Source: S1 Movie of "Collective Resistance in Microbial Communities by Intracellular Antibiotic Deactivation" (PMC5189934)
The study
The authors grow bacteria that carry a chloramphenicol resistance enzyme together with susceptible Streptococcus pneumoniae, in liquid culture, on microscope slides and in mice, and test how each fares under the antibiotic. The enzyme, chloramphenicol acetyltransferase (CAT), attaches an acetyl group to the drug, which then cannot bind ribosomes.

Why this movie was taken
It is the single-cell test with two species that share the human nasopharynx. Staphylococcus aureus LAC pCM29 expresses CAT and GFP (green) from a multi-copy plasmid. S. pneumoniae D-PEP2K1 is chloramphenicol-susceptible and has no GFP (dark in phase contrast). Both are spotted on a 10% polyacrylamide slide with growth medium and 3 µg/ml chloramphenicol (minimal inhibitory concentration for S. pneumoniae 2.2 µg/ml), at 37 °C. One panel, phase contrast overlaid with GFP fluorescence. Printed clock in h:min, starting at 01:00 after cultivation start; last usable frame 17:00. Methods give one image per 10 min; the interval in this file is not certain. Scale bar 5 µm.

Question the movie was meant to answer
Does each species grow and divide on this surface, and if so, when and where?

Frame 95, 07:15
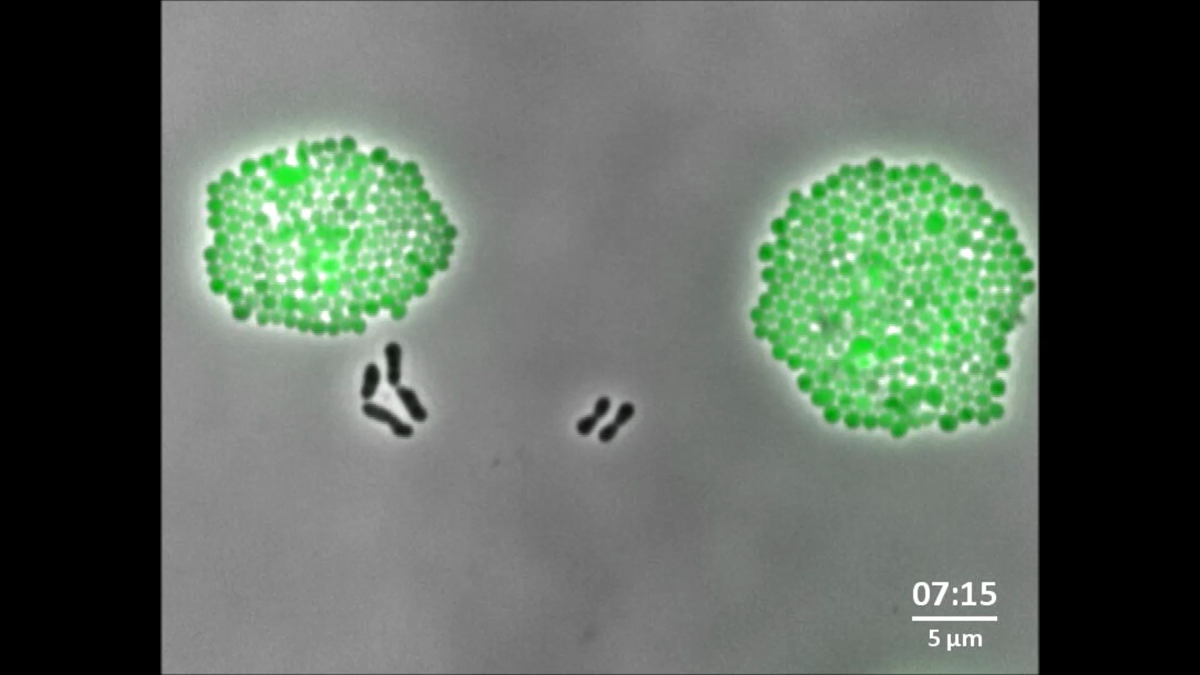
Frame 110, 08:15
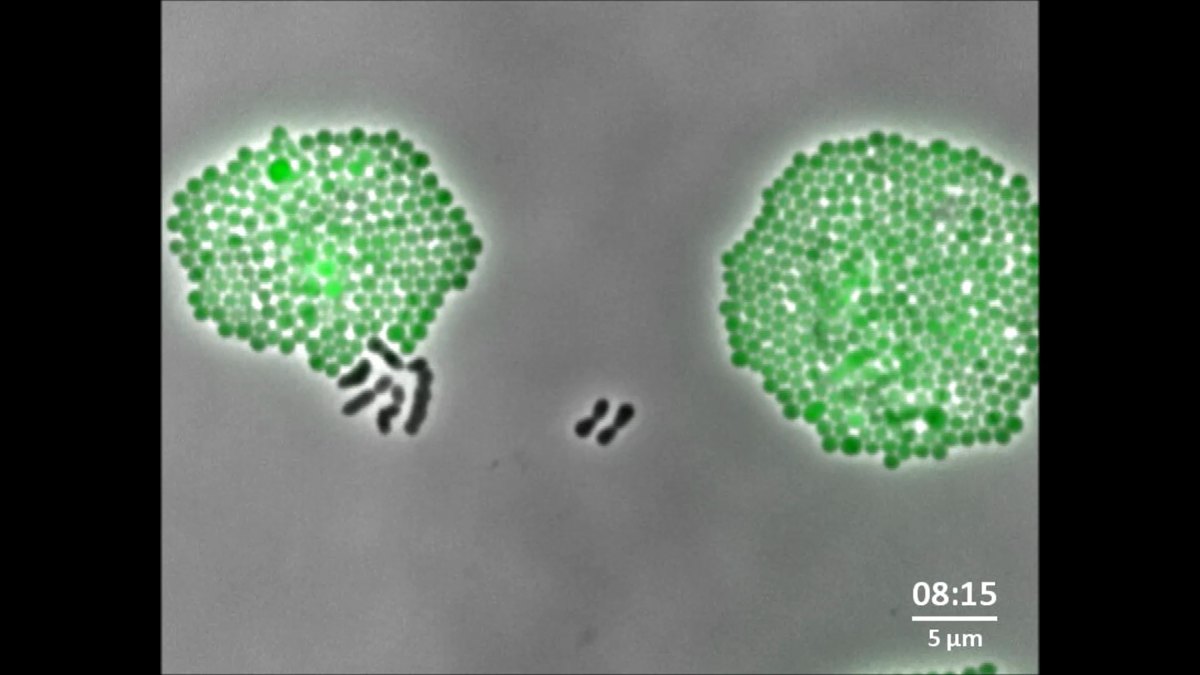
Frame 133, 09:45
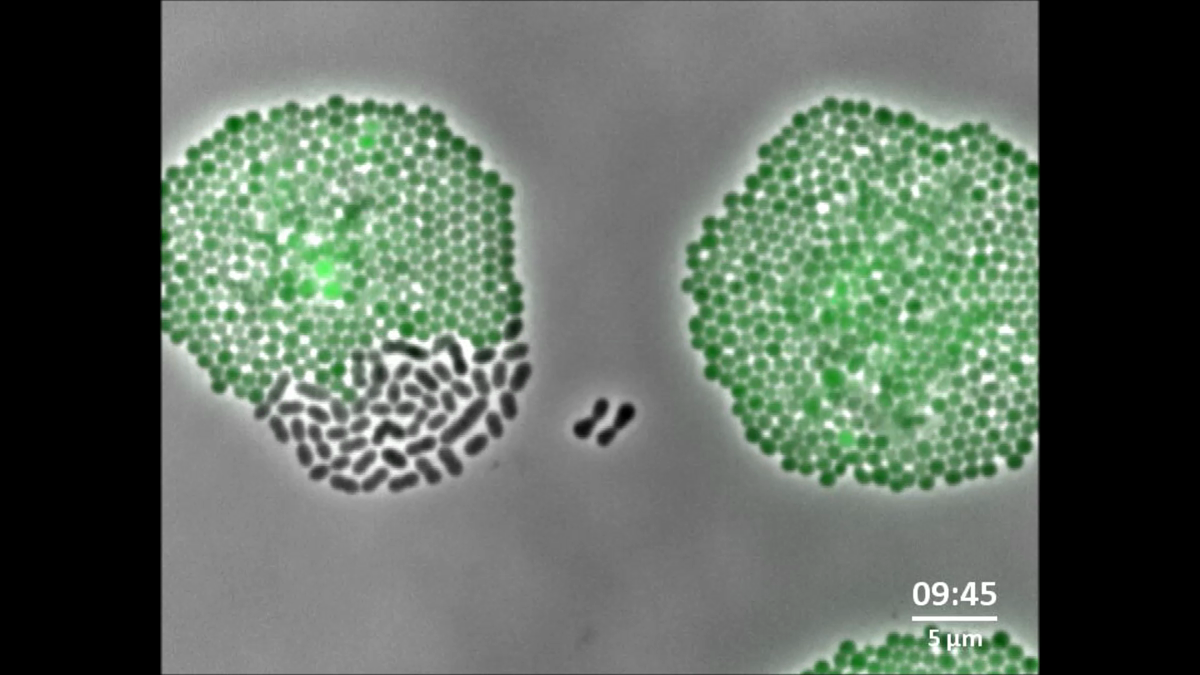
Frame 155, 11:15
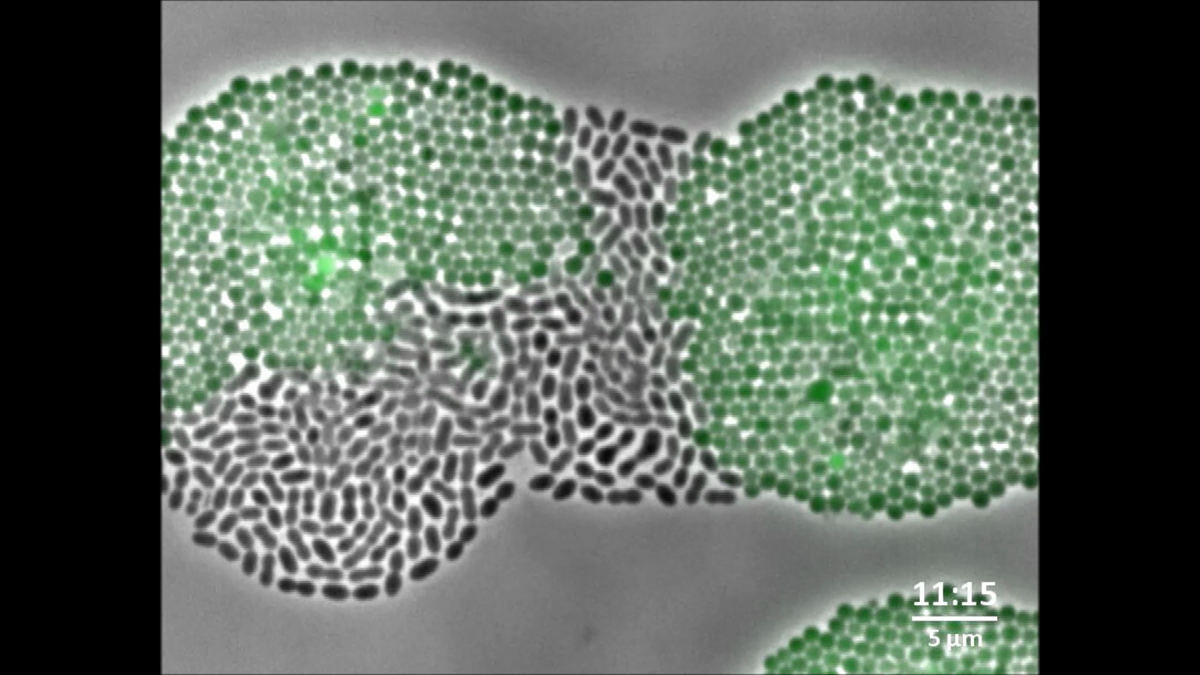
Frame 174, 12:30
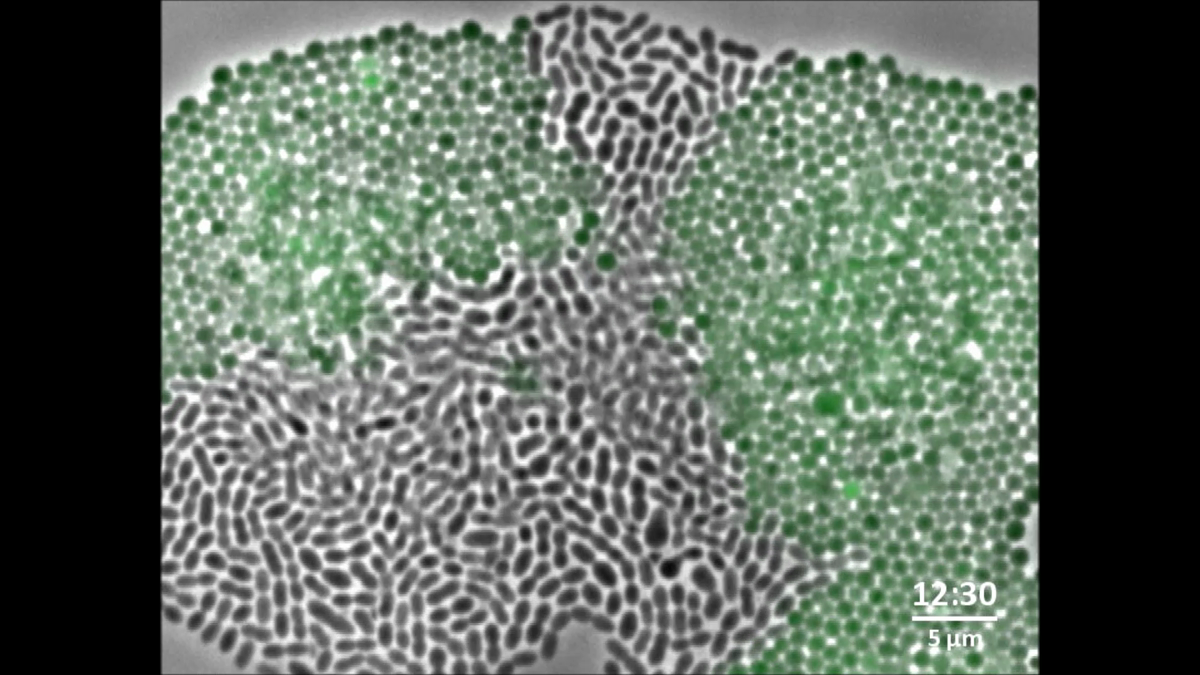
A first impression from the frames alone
Two founder diplococci gain mass at one end but never divide, even when dividing relatives surround them. Seen: from about 08:15 both diplococci darken and each swells at one end while the partner stays slender. They are still undivided at 11:15, although recovered pneumococci reached them by 10:00 and were doubling about every 40 minutes. They sit about 5 µm from S. aureus, no farther than recovered cells dividing at their own outer edge. Inference: residual drug is a poor explanation, because adjacent relatives divide in the same medium. They may have left the translation block with growth and septation uncoupled, for example through lost or misplaced division proteins, or autolysin and wall-synthesis imbalance. This would be a post-antibiotic fate in which the bacteriostatic block is lifted but the cell cannot return to division. Only two diplococci from one site are involved, so a shared lineage defect is possible.

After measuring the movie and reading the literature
Two rescued pneumococcal pairs swell instead of dividing
In one field, two side-by-side drug-stalled pairs of pneumococci grew again when neighbouring resistant bacteria multiplied, but they put most of that growth into one half and completed no division for hours in which their relatives multiplied around them.

What is missing comes first: nothing here reports drug, septal proteins or wall synthesis, and the case is two adjacent diplococci in one field. Cause and mechanism are untested.

What is seen is narrower than the first reading. Under the drug both founders grow about 1.5-fold by 05:15 and almost stop. Cells in the drug-only movie also enlarge and stop. Then the two founders gain a second time: +17% and +26% between 06:15 and 09:45, or +12% and +21% when the threshold follows their darkening. None of nine drug-only bodies does so; the largest gains are +10% and +5% by the same two measures. The gain lies in one half of each founder, +24% and +41%, with about +5% in the partners.

Relatives doubling in about 42 min reach them at 10:00. Neither founder completes a division before about 11:00. The right one's swollen half is two-lobed at 11:15 and partly debris at 11:30, so it may have tried to divide. The left one stays undivided to 14:45 and has lost its swollen half at 15:00. However, the field changes little after about 12:45, so only 10:00-12:45 is a fair test of recovery.

Several results weaken the idea of a special fate. Swollen ends form in drug alone, and two such ends remain intact to 17:00; two of eight drug-only groups lose a half. Lysis is therefore not evidence for a rescue effect. In the left group a body with one swollen end appears to resume division, and other misshapen cells linger. One teardrop cell in the recovered lawn swells and vanishes, a single case among more than 160 objects.

Lasting damage from a long block, with growth returning before septation, remains the best reading at about even odds. A longer lag with residual drug is close behind: the founders were farther from S. aureus than the left group when that group restarted, although some dividing cells were farther still.

The paper says only that a fraction of cells grew out, and Fig 3 shows these founders without comment. In its pneumococcus-only rescue, the cells that can be followed grow out within 4 h. The same laboratory had reported variable lag and perturbed shapes, with complete outgrowth after 1-4 h exposure. This is a small new case of known drug damage. Timed block and washout, scored for mass, division and lysis, would settle it.

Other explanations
1. Longer individual lag, with residual or slowly released drug (about 35%). FOR: founders were 4.5-7.6 µm from S. aureus before 10:00, while the left group was 1.3-4 µm away as it restarted at 07:15; misshapen slow cells also exist in the left group; lag lengthens with exposure and varies between cells (PMC4632196); growth may have ended before they could finish. AGAINST: dividing cells at equal or greater distance; nearly 3 h among dividing relatives.

2. Pre-existing defect of one lineage (about 10%). FOR: the pair is adjacent and alike. AGAINST: one teardrop cell (22 px wide), followed by eye from 10:45, arises in the recovered lawn and vanishes between frames 211 and 215. That is 1 conspicuous case among more than 160 segmented objects, so it is weak evidence.

3. Drug-phase swelling and lysis with no rescue component (about 5%). FOR: both happen in S2. AGAINST: no second growth phase in 9 of 9 S2 bodies.

4. Late lysis by siblings, S. aureus products or nutrient exhaustion: untested, possible for the ending, not for swelling, which precedes contact.

5. Darkening or focus artefact: rejected for area, since the gain survives a half-depth threshold.

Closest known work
PMC4632196 (opened by keyword passages; its figures and movies not seen) is nearest. Same laboratory, species, drug class including chloramphenicol, slide method. Same: heterogeneous lag after drug removal, perturbed shapes after 6 h, and with rifampicin one cell's progeny lysing while another's grows. Differs: after 1, 2 or 4 h exposure all observed cells grew out. Left as new: two founders that regrow in mass without completing division after a block of about 6 h or more relieved by neighbours.

PMC8687745 (opened by keyword): FtsZ depletion gives enlarged spherical pneumococci that lyse by LytA; genetic, no drug.

PMC10989873 (opened by keyword): chloramphenicol is lethal in B. subtilis lacking (p)ppGpp; different organism and mutant background.

PMC13155453 (not opened; abstract opening): mycobacteria, delayed regrowth and shape change after a bacteriostatic inhibitor.

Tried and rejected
- My earlier wording that rescue is itself lethal: withdrawn, because halves are lost in drug alone (2 of 8 groups).
- 'Does not recover in 5 h': withdrawn, because the field nearly stops changing after about 12:45.
- Local affine registration of founder pieces at 11:15-12:00 correlated only 0.36-0.58, so the right founder's surviving pieces are followed by eye and uncertain.
- Automatic neck splitting failed for the S2 body at (561,545) in the first and last frames examined; not used.
- Automatic widths in the dense lawn merge cells; only inspected cells used. Teardrop tracing before 10:45 is uncertain.

